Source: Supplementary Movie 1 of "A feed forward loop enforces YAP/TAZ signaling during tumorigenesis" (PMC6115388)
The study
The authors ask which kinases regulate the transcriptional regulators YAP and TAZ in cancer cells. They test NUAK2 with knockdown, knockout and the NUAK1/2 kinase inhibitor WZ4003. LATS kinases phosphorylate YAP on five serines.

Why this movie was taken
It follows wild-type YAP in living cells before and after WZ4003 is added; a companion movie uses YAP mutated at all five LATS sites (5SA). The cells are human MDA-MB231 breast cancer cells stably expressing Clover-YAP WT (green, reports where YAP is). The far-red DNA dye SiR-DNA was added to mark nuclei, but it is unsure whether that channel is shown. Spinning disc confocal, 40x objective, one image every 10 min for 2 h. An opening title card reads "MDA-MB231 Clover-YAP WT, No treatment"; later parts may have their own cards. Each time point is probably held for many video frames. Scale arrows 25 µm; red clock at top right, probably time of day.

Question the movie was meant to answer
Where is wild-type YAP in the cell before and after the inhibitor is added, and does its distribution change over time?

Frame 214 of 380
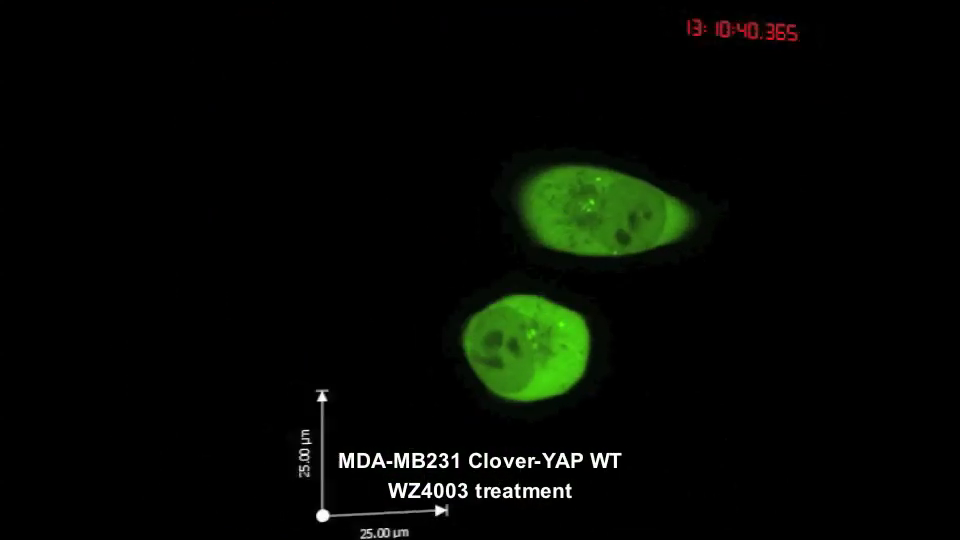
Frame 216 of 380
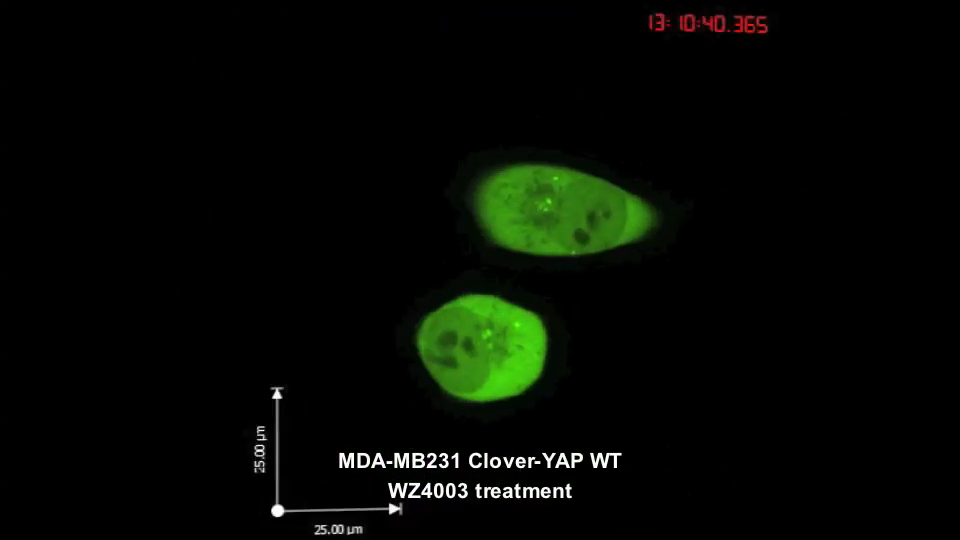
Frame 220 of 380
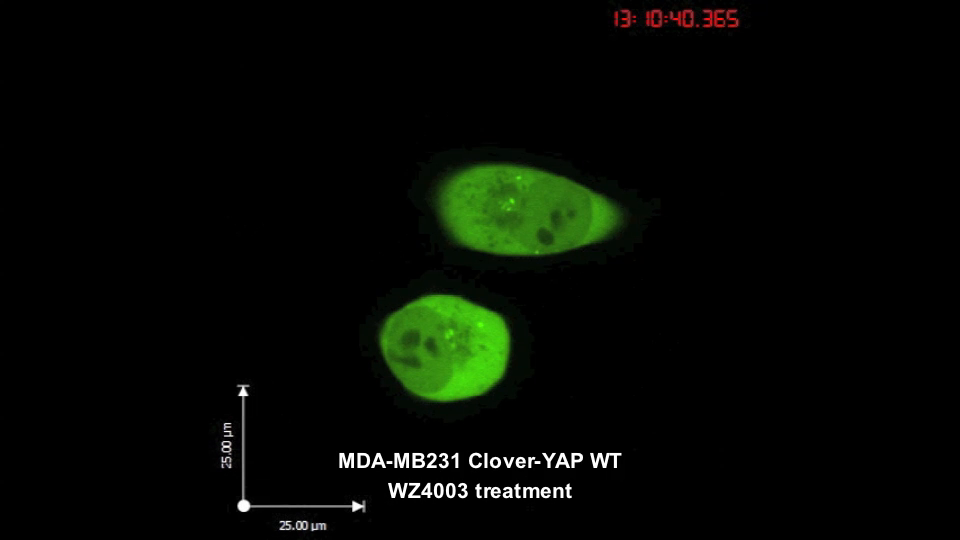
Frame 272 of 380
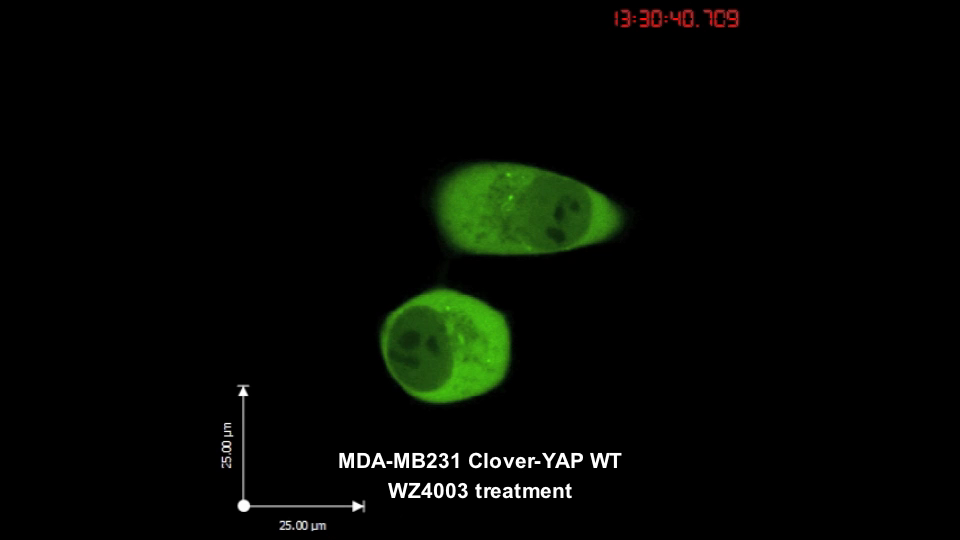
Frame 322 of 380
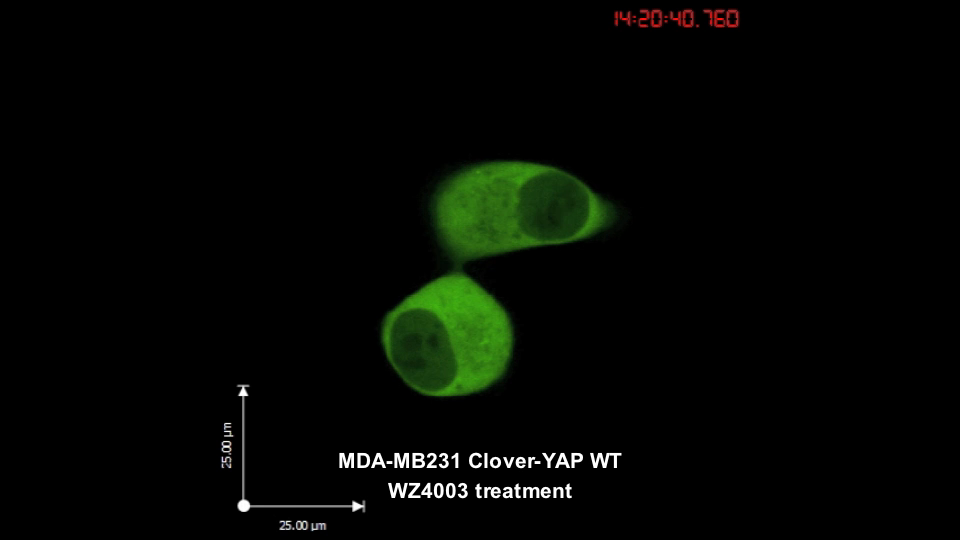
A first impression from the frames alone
Two cells with different starting ratios and speeds lose nuclear YAP and converge on a similar partial plateau. Seen: at 13:10 nuclear Clover-YAP is about 0.7 of the cytoplasm in the lower cell and 0.8 in the upper. Both fall from 13:20. The lower levels off by about 13:40, the upper by 13:50-14:00, both near 0.5, and neither recovers by 15:10. The envelope step sharpens, and nucleoli stay darker than the nucleoplasm, so some signal remains inside. Four untreated cells showed no shared trend over 110 minutes. Known: YAP shuttles, and LATS phosphorylation with 14-3-3 favours the cytoplasm. Inference: the drug may raise export or anchoring, or reduce import. The common floor would then be a new shuttling balance or a bound nuclear fraction, although out-of-focus light could contribute. The lag between cells could reflect different LATS activity or YAP dosage. Different cells and the lack of a vehicle control limit attribution.

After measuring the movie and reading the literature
Drug empties YAP from two cell nuclei
In 2 of 2 breast cancer cells filmed under a NUAK-blocking drug, the protein YAP drains from the nucleus over about 30 to 50 minutes, one cell 10 to 15 minutes behind the other, and stays at low, similar but not identical levels, which is essentially the loss the authors already report.

YAP moves in and out of the nucleus continually, and phosphorylation at the LATS sites favours the cytoplasm. The question was whether two cells given the NUAK inhibitor WZ4003 lose nuclear YAP at different speeds yet settle at one partial floor. Cause and mechanism are untested here: the movie has no measure of LATS activity or transport, and no time of drug addition.

The loss is plain in 2 of 2 treated cells. Nucleoplasm relative to nearby cytoplasm falls from 0.92 to 0.48 in the upper cell by 14:00 and from 0.72 to 0.43 in the lower by 13:40, with no recovery by 15:10. Nuclear signal halves while cytoplasm drops 10-20% by 14:00. Total in-plane signal also dips, so some bleaching or focus change is present, but too little to explain the nuclear fall. Three measured untreated wild-type cells stay at 0.74-0.89, leaving out one misplaced point. One measured cell with LATS-resistant 5SA YAP shows no consistent loss.

The two stronger claims weaken. Different speeds: shifting the upper curve 15 minutes and scaling by 1.14 gives 4% scatter instead of 10%, and delayed-fit rates overlap; but nucleolar-subtracted curves do not favour a shift. Ten-minute sampling leaves onset and rate unresolved. Common floor: plateaus are 0.48 and 0.42, close but distinguishable. The fold difference shrinks only from 1.25 to 1.15, and the floor depends on an unknown display curve: about 0.23 and 0.16 if sRGB-like. Late nucleoli reach 0.62-0.78 of nucleoplasm, so much of the residual could be stray light. That some nuclear YAP persists is inference.

The best explanation is the authors' own: NUAK inhibition raises LATS-site phosphorylation and shifts the shuttling balance. Published import near 0.02 per second, no immobile YAP pool and slower 5SA export imply transport re-equilibrates in about a minute. Half-times of 10-18 minutes would then track upstream events, with no bound pool required. Those rates come from other cells.

The paper reports relocalization within 30 minutes and 5SA resistance. Supplementary Fig. 4b shows a second wild-type field, dark nuclei in 2 of 2 cells at 30 minutes and 2 hours, beside unchanged DMSO cells, so the vehicle control thought missing is published. What I did not find there is the per-cell curve: the upper cell needs 40-50 minutes after the first frame to level off. Similar YAP exits after other drugs are known. Fig. 1b, fixed cells at 16 h, was not opened. The finding is real but ordinary.

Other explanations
1. Residual is mostly out-of-focus cytoplasmic light. For: late nucleoli are 0.62-0.78 of nucleoplasm. Against: nucleoplasm stays brighter than nucleoli, leaving about 0.2 after subtraction. About 35% as the main part, near certain as some part. Test needed: raw z-stacks, not available.
2. Retained nuclear-bound YAP. For: some nucleoplasmic signal remains. Against: not needed; published FRAP finds no immobile fraction, in fibroblasts. About 10%. Test needed: nuclear FRAP, cannot be run.
3. True rate difference from LATS activity or YAP dose. For: lower cell is about 1.4 times brighter and earlier; nucleolar-subtracted curves do not favour a shift. Against: n = 2; delayed-fit rates overlap; raw curves align with a 15-min shift. About 35%.
4. Bleaching, focus or rounding as the main cause. For: lower cytoplasm dims 20-25%, total signal dips, both treated cells are compact from the start. Against: nucleus falls far more than cytoplasm, area stays within about 6% to 14:00, and DMSO and 5SA cells do not show it. About 5%.
5. NUAK-independent drug effect, for example on actomyosin. Actin drugs and Src inhibitors also move YAP out. Not excluded by this movie; the paper's siRNA and knockout data argue against it as the whole story. About 15%, overlapping with LATS-site dependence.

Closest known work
NEAREST OPENED: PMC6115388, the source paper: same cells, drug, nuclear loss and 5SA resistance. Left as new: only the per-cell curves of 2 cells (levelling at about 30 and 40-50 min, residual level).
PMC6035388 (opened, passages): EYFP-YAP1 FRAP/FLIP in fibroblasts; import about 0.02 per second, no immobile fraction, export as the regulated step. Same mechanism class; no NUAK inhibitor.
PMC8313864 (opened, passages): optogenetic import and export rates; LATS-site mutation slows export; high cell-to-cell variability. Different perturbation.
PMC7486942 (opened, passages): single-cell YAP N/C traces after latrunculin B, and fast nuclear exit for about 25 min after thapsigargin, then re-entry. Similar timescale; here no re-entry in 2 h.
PMC9578710 (opened, passages): YAP/TAZ shuttling model with acetaminophen; different drug and direction.
PMC12386767 (opened, passages): follow-up kinome screen; no live WZ4003 series seen.
PMC3969223 and PMC10175612 (not opened): WZ4003 selectivity and non-YAP use.

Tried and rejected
A first 5SA measurement gave an apparent fall from 1.23 to 0.91; the zoom showed the ellipses overlapping bright cytoplasm, and corrected ellipses gave no consistent trend (right side up, left side down). First whole-cell totals leaked to background and were redone with boxed masks. Frame 338 (14:30) is dimmer in both compartments; its ratio is not shifted. Movie 2's first held treated image is out of order (18:59 shown before 18:49) and was excluded. The last untreated cell C point was discarded because the ellipse was misplaced. The upper treated 5SA cell was not measured because its nucleus is barely distinguishable. The time-shift test on nucleolar-subtracted curves did not favour a shift. Published stills could not be loaded for measurement.

